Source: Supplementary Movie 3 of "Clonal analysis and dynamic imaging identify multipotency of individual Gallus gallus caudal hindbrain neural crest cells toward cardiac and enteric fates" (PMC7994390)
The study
The authors label neural crest cells of chick embryos with replication-incompetent avian retroviruses carrying fluorescent proteins, trace the progeny of single cells, film living tissue slices, and perturb signalling receptors, to ask how these cells come to populate different organs.

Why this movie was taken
It is part of the live imaging of unperturbed cells at the pharyngeal junction, the region between the routes to the heart and to the gut. Virus was injected into the neural tube at stage HH9, from mid-otic to somite 3 (the cardiac level); embryos were harvested about 22 h later (HH13), sliced and cultured. Single panel, lateral view, confocal. Red is Utrophin-Scarlet, which marks the actin cortex of infected cells; uninfected tissue is dark. The small white dots are not explained; they are probably cell-centre marks from tracking software. Frame interval, total duration, scale and the on-screen direction of anterior and posterior are not stated. Many frames of the file are repeats.

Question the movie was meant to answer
How do individual labelled cardiac-level neural crest cells behave in this region, and do they change position along the anterior-posterior axis?

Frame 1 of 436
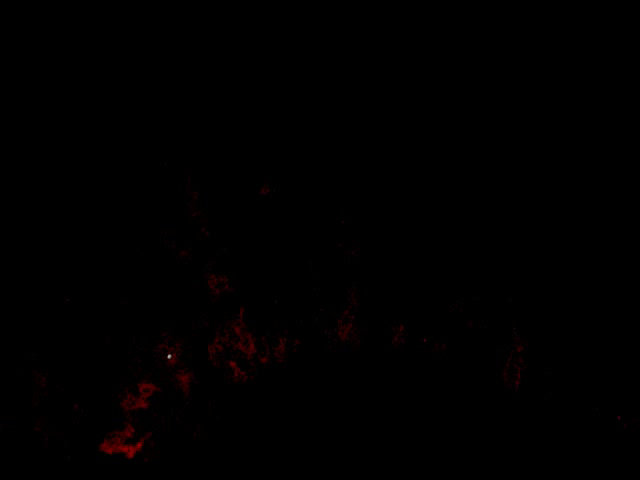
Cardiac-level neural crest cells leave the dorsal neural tube of the caudal hindbrain, lose their epithelial contacts and crawl ventrally through loose mesenchyme. At the pharyngeal junction their routes part: in chick, some cells are known to continue through the caudal pharyngeal arches to the heart's outflow tract, others to enter the foregut and contribute enteric neurons and glia. Crawling depends on cortical actin, which pushes out protrusions at the front and, with myosin, contracts to bring up the rear. Utrophin-Scarlet binds that actin, so it outlines infected cells and their protrusions. Because the virus cannot spread, labelled cells are those infected in the neural tube about 22 hours earlier, or their progeny; unlabelled crest and host tissue stay dark. The film asks whether individual cells keep their anterior-posterior level or change it.

At the start, the labelled cells have already left the neural tube and lie scattered in an arc, some in loose clusters and others alone, with dark gaps that may hold uninfected neighbours. Several have irregular, mesenchymal outlines, and one in the central cluster bears a thin process, probably a protrusion. The brightest group is tightly packed, possibly sister cells. One dim cell carries the probable tracking mark. A single frame cannot show direction of travel.

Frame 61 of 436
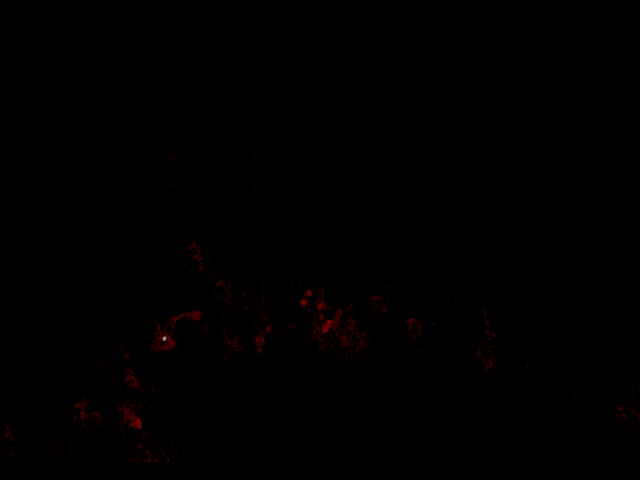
The crest cells are actively remodelling their cortex, but clear directed travel is not yet established. The tracked cell first drifts away from the central cluster, then returns. Much of this is shared with other labelled cells, including distant ones, so probably reflects slice movement. Its shape change is more telling: midway through, an actin-rich process appears on the side toward the central cluster. It keeps a bright, swollen end while its neck thins and the cell body becomes compact. This is probably a leading protrusion probing for grip or contact, with F-actin concentrated at its tip. A trailing tail, or a second cell touching the first, would look similar; whether the body follows the tip will help decide.

The bright packed group resolves into two rounded cells that steadily part and become irregular again. They could be sisters, or neighbours repelling on contact; no division is visible. Small round blobs beside another cluster may be blebs or cell fragments, while fading cells may simply have left the focal plane.

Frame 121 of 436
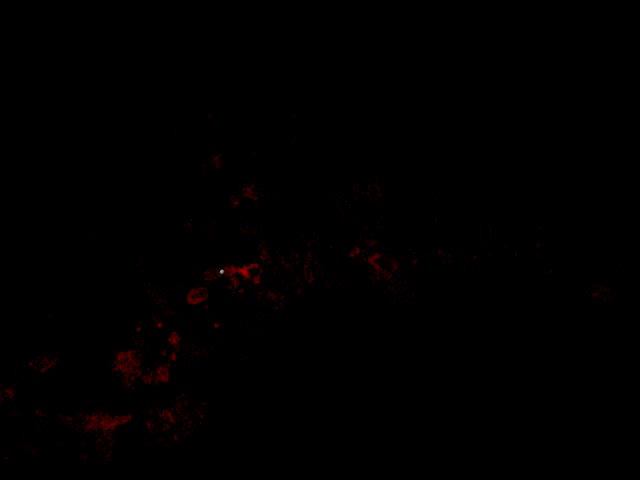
The tracked crest cell keeps its actin-rich process pointed toward the central cluster while separating from a partner at its rear. The apparently single body first elongates, then resolves into an oval cell with a hollow cortical actin outline and a slender marked cell ahead of it, with a gap opening between them. Contact repulsion would fit, as would completion of a division, but no mitotic rounding or cleavage furrow is clear. This supports the earlier possibility that two cells were touching.

The leading process brightens and stretches into a thin taper, then shortens and breaks into branched patches, suggesting F-actin gathers and is remodelled at the front, perhaps during contraction. It may also be touching another labelled cell there.

Most of the marked cell's large displacement is shared with the labelled tissue, but not all of it: the mark travels about a fifth farther than labelled cells well ahead of it and about half again as far as those behind. Part of that excess, roughly one compact cell diameter, probably comes from the mark passing from the joint body into the front cell, and part from real forward movement, because the process tip also outruns the tissue slightly. The oval cell lags. A change of anterior-posterior level remains unproven.

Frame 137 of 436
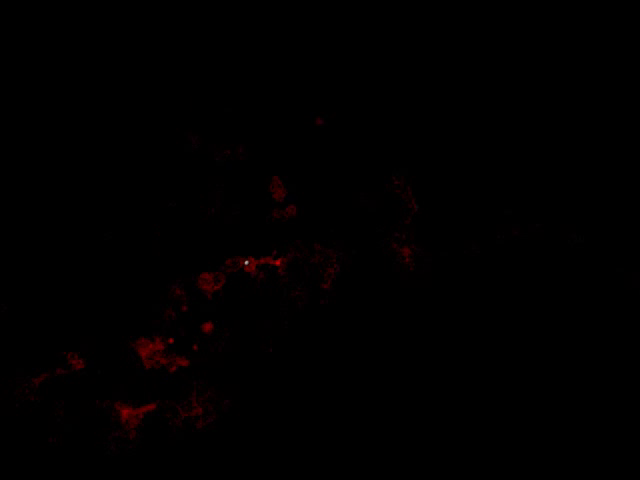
The tracked crest cell is reshaping its leading process without clearly advancing through the tissue. The branched actin patches at its front first gather into one straight, bright taper, which then thins, briefly forks at its tip and sprouts a side branch, and ends beaded with a bright tip. Its reach barely changes, so the cell is probably selecting among protrusions while keeping the same polarity. Labelled cells near and far shift almost equally in the same direction, so most of its displacement is again shared tissue or slice movement.

Behind it, the oval cell broadens and shows two hollow compartments outlined by cortical actin. It could be two overlapping cells, a division or a large bleb; no furrow is seen forming. A faint rear part of the tracked cell comes close to it again, which weakens lasting contact repulsion as the explanation for their earlier separation.

Farther back, an elongated cell becomes three-armed, showing that protrusive remodelling is not unique to the tracked cell.

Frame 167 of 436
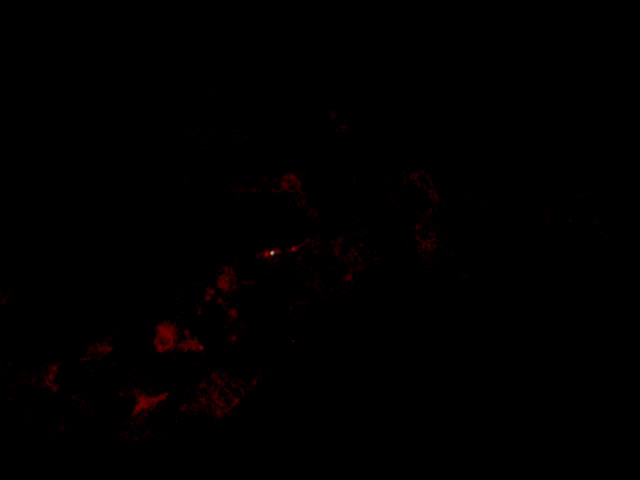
The tracked crest cell may be starting to draw its body into its leading process. Its link to the oval cell behind is visible briefly, then a gap opens and the cell rounds into a hollow ring of cortical actin with a long, thin process still pointing at the central cluster. By the end the ring is gone and only a slender, beaded spindle remains, its mark now on what was the process neck, while the tip has barely advanced. Rear contraction pulling the body forward would fit, but so would the body slipping out of focus.

It moves slightly farther than most labelled cells, though the excess is less than a cell length and the central cluster keeps pace. A change of anterior-posterior level is still unproven.

The oval cell's two compartments merge into one compact outline without a visible furrow, weakening division. Elsewhere, a faint cell with lacy actin spreads wider, and the brightest pair separates briefly, then touches again, arguing against lasting repulsion.

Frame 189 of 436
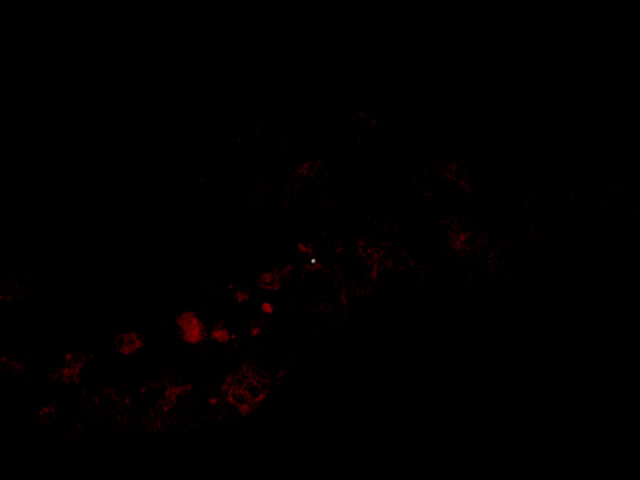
The tracked crest cell remodels its spindle while the tissue carries it, with only weak evidence of moving by itself. Most labelled cells shift together, and its mark gains between half and one cell diameter on them. The mark ends between two faint actin patches rather than on the brighter one, however, so much of this gain is probably the mark shifting within the cell. The spindle shortens and breaks into these patches while its tip is lost rather than advancing, which fits a body drawn into its process and then remodelled, although leaving focus could also dim it. Without a known axis, a change of anterior-posterior level remains unproven.

The oval cell behind also travels farther than the tissue. It briefly appears as a compact piece and a lacy one, then a single outline with a process toward the tracked cell, so it is probably following.

The brightest cell rounds up, then becomes bean-shaped as its neighbour compacts and separates. This could be early division, but no furrow or daughters are visible. Another spindle-shaped cell becomes a ring, while the three-armed cell frays and dims.

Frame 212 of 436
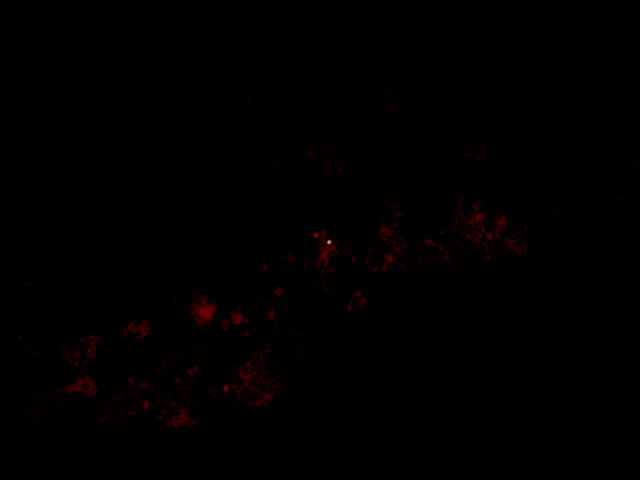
Crest cells are reshaping individually while the tissue carries them along, and the clearest sign of crawling is now in an untracked cell. At the end of the arc behind the brightest cell, a small, faint cell brightens, becomes oval, then irregular with a hollow centre. It moves about a cell length farther than its labelled neighbours, drawing level beneath one it had trailed, so active migration is likely, although a different part coming into focus could add to the shift.

The tracked cell moves almost exactly with the labelled cells behind it, so the earlier suggestion of independent advance is not reinforced. Its scattered actin gathers into a compact, branched body around the mark, with a small bleb-like blob beside it, which favours remodelling over simple loss of focus. The oval follower fades to faint patches, so its pursuit cannot be confirmed.

The brightest cell briefly bridges toward its neighbour, then separates and becomes ragged, with no furrow, weakening early division. Any change in anterior-posterior level remains unproven.

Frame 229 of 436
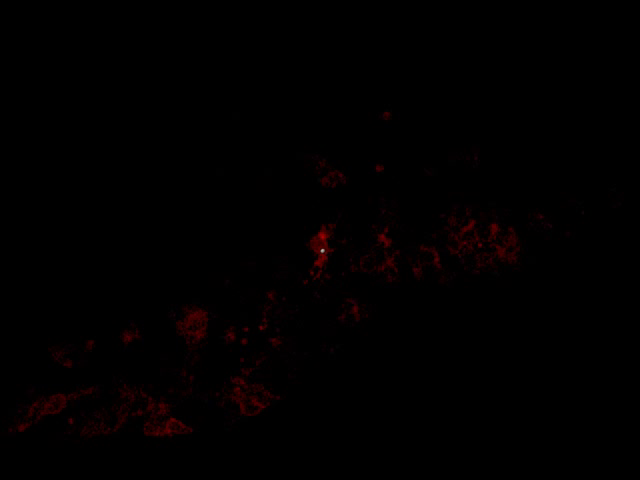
The crest cells keep switching between compact and extended shapes, with little independent progress. The tracked cell's scattered actin fills into a teardrop-shaped body whose taper points into the gap between it and the brightest pair. The body then broadens into a lobed shape while the taper frays into branches, so actin is probably being reorganised in one protrusion. The mark shifts one way and partly returns; most labelled cells share its net shift, so this is not evidence of crawling.

The cell at the end of the arc, earlier the clearest candidate for crawling, becomes a long spindle. Its hollow body now lies nearly a cell length back toward the arc's end, with a process reaching near its former position. If it is the same cell, this weakens my reading of steady migration and suggests extension or reversal; an overlapping cell entering focus is also possible.

The large lacy cell contracts into a wedge with a clearer cortical rim. The brightest cell spreads and dims, while its neighbour is reduced to small blobs, perhaps blebs or fragments.

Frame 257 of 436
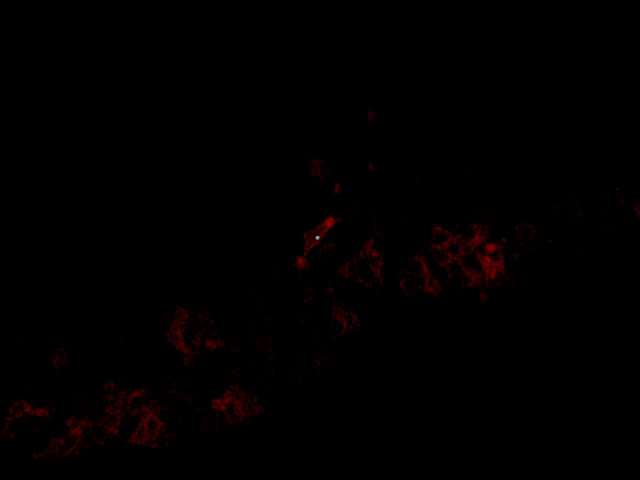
The tracked crest cell is changing polarity rather than simply following its old front. Its frayed taper draws in and the body briefly rounds into a cortical actin ring. A thin process then appears on the opposite side, thickens and acquires a bright, swollen end, while the old side narrows to a neck with an actin-rich knob. Probably F-actin now supports competing protrusions at both ends, with the new one becoming stronger, so my earlier reading of persistent polarity no longer holds. The old end could become a retracting tail, but it has not let go.

Relative to the labelled cells around it, the body advances toward the new process by nearly a compact cell diameter, largely by holding its place while the tissue slides the other way. This fits a new front that has gained some grip. Late on the whole cell slides with the tissue while its mark lags, so the mark's path is not a clean measure of crawling.

Elsewhere, the end-of-arc cell shortens into a bent shape, which fits process retraction, and a compact cell opens into a hollow, crescent-like outline. Neither shows a sustained change of position.

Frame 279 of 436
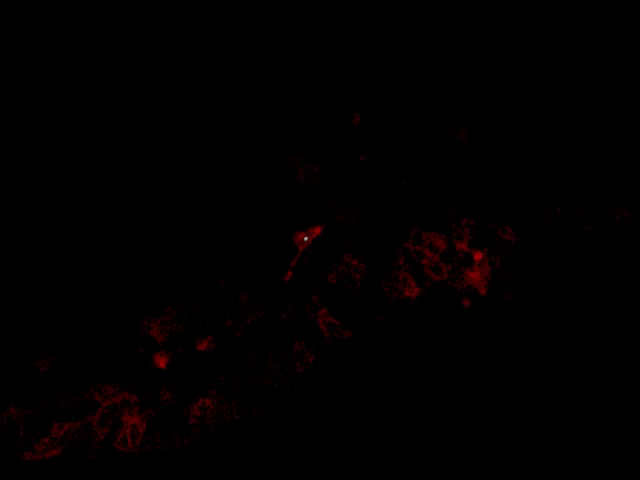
The tracked crest cell is still bipolar, and its body is gathering toward the newer end. The old process first lengthens as the knob on its neck draws out into a taper reaching farther from the body. A passively trailing tail would not gain ground this way, so this end was probably still pushing or gripping. It later thins into a beaded strand while the body compacts into an actin-rich wedge against the newer end. Rear contraction could do this, but the newer tip barely advances, the old end has not detached, and the field's late shared shift accounts for most of the mark's movement.

Farther along the arc, the crescent-shaped cell resolves into three pieces, two of them compact and rounded. Fragmentation, large blebs or overlapping cells could explain this; no furrow is visible. On the other side, a dark gap opens between a wedge-shaped cell and its clustered neighbours, perhaps as contacts loosen. No sustained change of anterior-posterior level is evident.

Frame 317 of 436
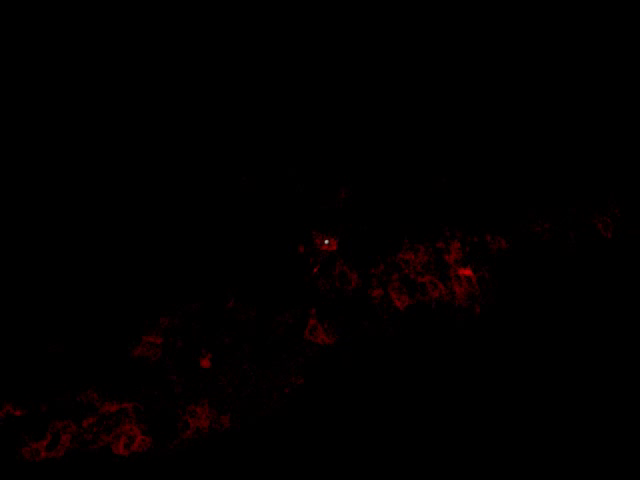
The tracked crest cell now gives the clearest crawling sequence so far: it moves toward its newer end while drawing in the old one, which has become a retracting tail. Its body first broadens around a faint, lacy front, while the beaded old process holds on. Most of the advance comes next, as the body shrinks to a small, multi-armed shape and the process shortens to a stub. By the end the body is compact, with only isolated actin spots behind it, perhaps tail remnants. Labelled neighbours end shifted in other directions, so the gain of roughly a cell length, which narrows the gap to the central cluster, is not just tissue drift. Probably myosin contraction pulled the rear free as the new front gripped. Dimming leaves some focus change possible, and without a known axis the advance cannot be read as an anterior-posterior change.

Cells in the central cluster show closely apposed cortical rings without dispersing. On the tracked cell's other side, one rounded piece fades and its compact neighbour briefly appears as two small blobs, which fits blebbing or fragmentation better than division.

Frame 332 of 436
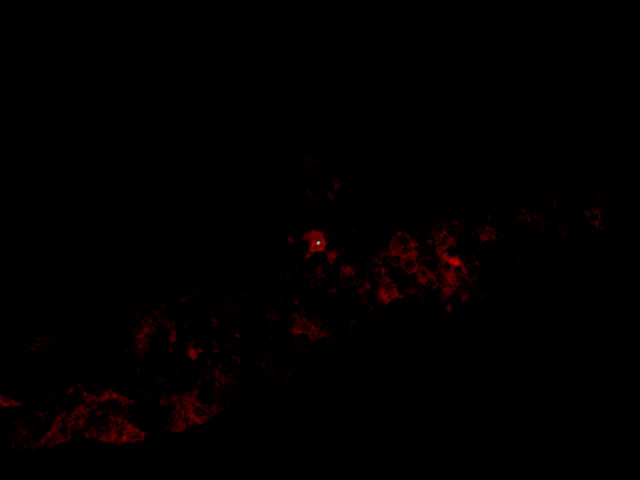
The tracked crest cell pauses in its advance and rebuilds its body. It first keeps a short taper on the trailing side, then draws most of this in and becomes a compact, blocky cell with a fuller actin cortex, as if resetting between crawling steps. Nearly all labelled cells slide the same way; the tracked cell lags by about half a cell length, while the isolated spot behind it travels with the tissue. That fits a detached tail remnant, and the lag may be some independent movement, but it barely narrows the gap to the central cluster.

Between them, a ring-shaped neighbour first concentrates actin on its cluster-facing side, then breaks into patches. At the cluster's edge, a lacy cell resolves into a round cortical ring, with no furrow to indicate division. Farther back, hollow cells become filled, angular shapes. Spreading could do this, but several changing together also suggests that the optical section now grazes their cortices. No anterior-posterior change is established.

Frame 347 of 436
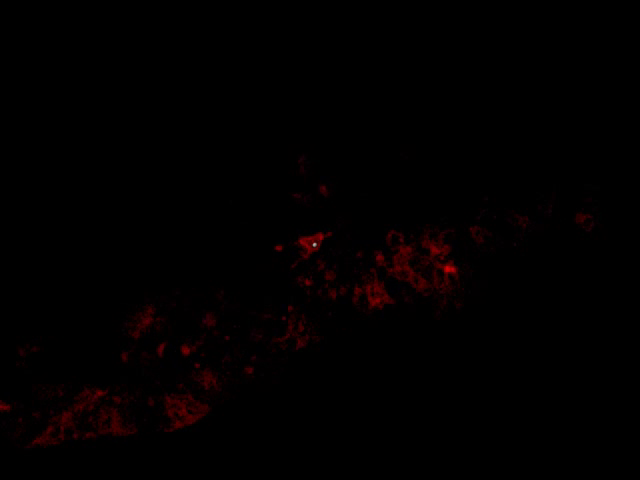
The tracked crest cell ends its pause and polarises again, sending a blunt, actin-rich process obliquely forward on its cluster-facing side while a thin, beaded strand trails from the opposite side. The blocky body becomes a triangle in one quick step. The front process then thins to a short taper, the strand shortens against the body and a hollow cortical rim sharpens, which fits a new front forming while a rear fibre is drawn in. The strand could also be a second, exploratory protrusion.

Most labelled cells slide the same way, against this new front; the tracked cell lags by less than half a cell length, and the isolated spot behind it falls farther back. This supports a detached remnant and perhaps some grip, but the cell barely gains on the central cluster.

Its patchy neighbour breaks into more small blobs, and the large ring at the cluster's edge gives way to lacy actin with a smaller ring. Blebbing, fragmentation or a changed focal plane could explain these. Anterior-posterior change remains unproven.

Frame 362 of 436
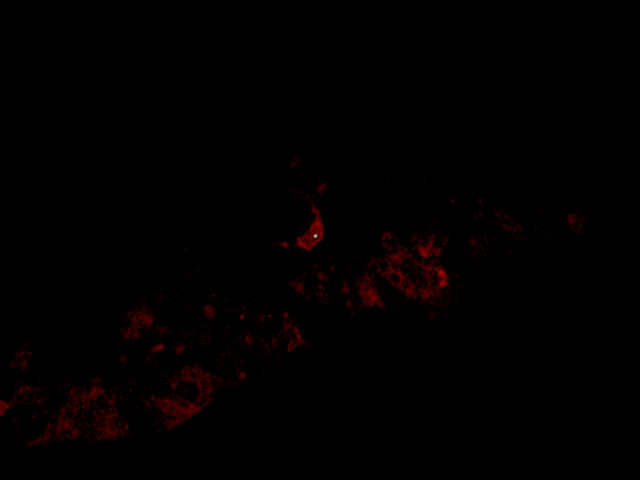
The tracked crest cell is steering: it builds a new front that turns away from the central cluster, toward small labelled cells or fragments lying off the arc. It first draws in the beaded strand and fills into a broad, blunt block with strong actin and a short spike at its leading corner. That corner then narrows and extends into a curved process about as long as the body. Probably actin assembly persisted there while the rest of the front contracted. The body shifts toward this side by less than half a cell length, early on, without matching movement in most labelled neighbours, so some crawling is likely. The gap to the cluster narrows mainly because the cluster slides.

The spot behind moves toward the tracked cell late on, against the general slide, so my detached-remnant reading is weakened; an unseen tether or another cell is possible.

Farther back, a faint patch beside the wedge-shaped cell becomes a hollow actin outline joined to it, through spreading or a changed focal plane. Anterior-posterior change remains unproven.

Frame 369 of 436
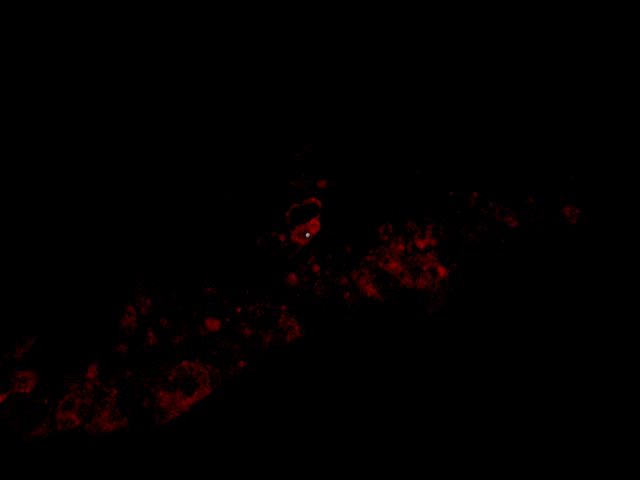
The tracked crest cell has replaced its narrow front with a much broader actin structure on the same side, away from the central cluster. The curved process gives way to a thin actin arch about as wide as the body, enclosing a dark space and nearly rejoining the body at both ends. It could be a large bleb that has regained its cortex, a thin sheet with F-actin mainly at its edge, or a process bent around an unlabelled neighbour. It could equally be the cortex of a second labelled cell pressed against the first, because other cells here show the same dark centre and cortical rim at about this size; the frames cannot separate these. Allowing for the shared tissue slide, the structure gains width rather than reach, and the actin-rich body barely advances. The mark's sideways shift is partly a change of position within the cell. My steering interpretation therefore holds for protrusion but not yet for travel.

The small spot beside the body moves with the tissue. Farther back, the wedge-shaped cell and its attached outline now form a clearer hollow cortical ring, while the large lacy cell separates into patches, through reshaping or a changed optical section. Anterior-posterior change remains unproven.

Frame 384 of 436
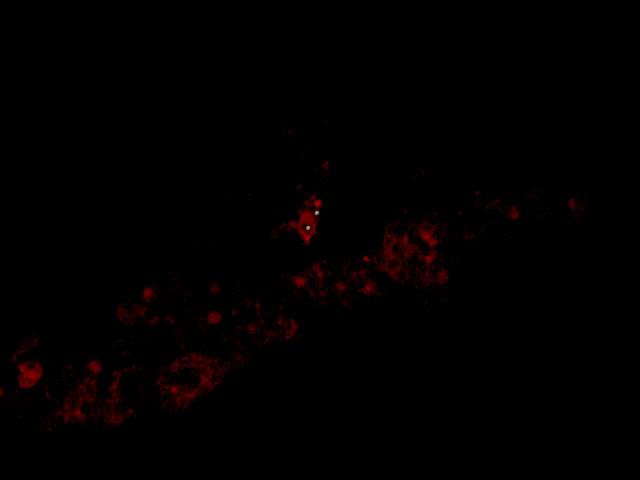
The tracked crest cell's broad front, or a second cell lying against it, is collapsing. The actin arch first thickens into a knob on one side and opens beside the body, then closes quickly into a small beaded patch around a shrunken dark space. Meanwhile the body becomes a compact diamond with a short rear spike and a faint side process.

A second mark appears by the arch and then moves to its opposite side, so the tracking may treat it as a separate cell, perhaps a daughter. No rounding or furrow is visible, so a retracting bleb or sheet fits equally well. The body moves with the tissue and gains no ground; only the small spot ahead travels farther, away from it.

At the far end of the arc, a hollow cell rounds and fills with signal, then loses its visible link to a process, by retraction or leaving focus. Mitotic entry is possible but unproven. The large lacy cell's actin spreads more evenly around its rim. Anterior-posterior change remains unproven.

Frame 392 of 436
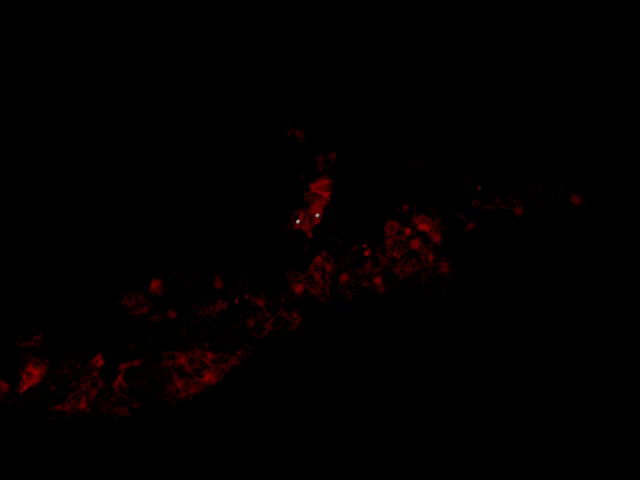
The tracked crest cell, or the pair of cells touching here, has switched from contracting to extending again, along the same off-arc direction away from the central cluster. The compact diamond becomes a column nearly half again as long, topped by a broad, actin-filled block where the collapsing arch had been. Its rear tip moves only with the tissue, while the far end advances beyond that shared slide and closes on the small spots ahead. This is probably front extension without the rear following yet.

A bright actin band crosses the block and the two marks now sit side by side, so the far part could be a second cell in contact. No furrow is seen, and the marks may have swapped places.

The rounded cell at the arc's far end becomes angular and tapered, making my suggestion of mitotic entry unlikely. The large lacy cell's hollow centre fills with signal as it becomes wedge-shaped, by reshaping or because the section grazes its cortex. Anterior-posterior change remains unproven.

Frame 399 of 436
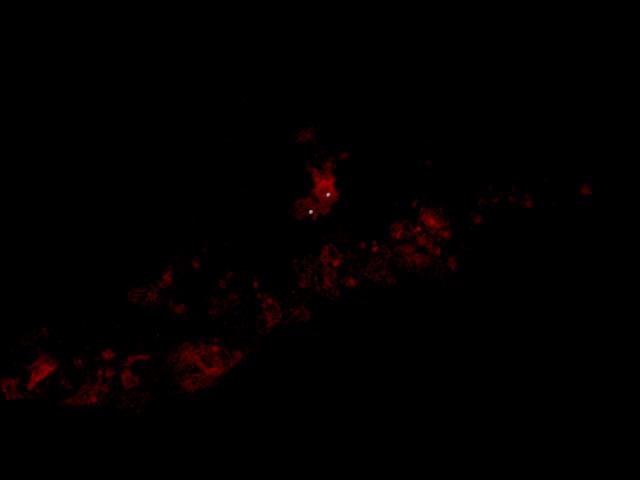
The tracked crest cell, or the contacting pair, now follows its extension with contraction: the rear closes up and the actin-rich body gathers toward the off-arc front. In one step the column shortens into a bright, compact cell with a darker centre, probably its nucleus, and two ragged processes reaching toward the small spots ahead. Its mark moves about half a cell length beyond the shared tissue slide and the rear edge draws up as well, which fits myosin-driven retraction behind a gripping front. The front itself gains little, and part of the mark's jump may be repositioning within the cell.

A dimmer, lobed part with its own mark lies behind and to one side. This favours two touching cells over one column, but does not show whether they are sisters; no furrow is visible.

Farther back, the hollow cell beside the large lacy one gathers into a small ring separate from a short actin strip, perhaps a withdrawn process. Anterior-posterior change remains unproven.

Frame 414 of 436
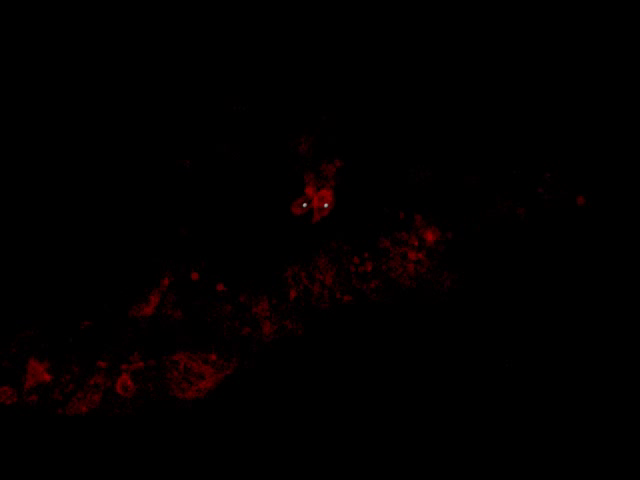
The two touching crest cells now show as separate bodies, and the dimmer one draws level with its partner. The dim lobe first compacts into a small, rounded cell with a narrow dark gap beside the brighter cell, which fills into a diamond. In the last step both open into hollow outlines of cortical actin, one mark in each, with a bright actin seam along their contact. This firmly supports two cells, but they were already distinct before the rims sharpened and no furrow appears, so sisterhood stays open.

The brighter cell and the spots ahead move with the tissue, while the dimmer cell gains about half a cell length against that slide, so it is probably crawling after its partner. The brighter cell's processes fade, then return as beaded arms without gaining reach.

Along the arc, ragged patches gather into a spindle and the small hollow cell's ring sharpens, while central-cluster outlines break into speckles, probably partly a focus change. Anterior-posterior change remains unproven.

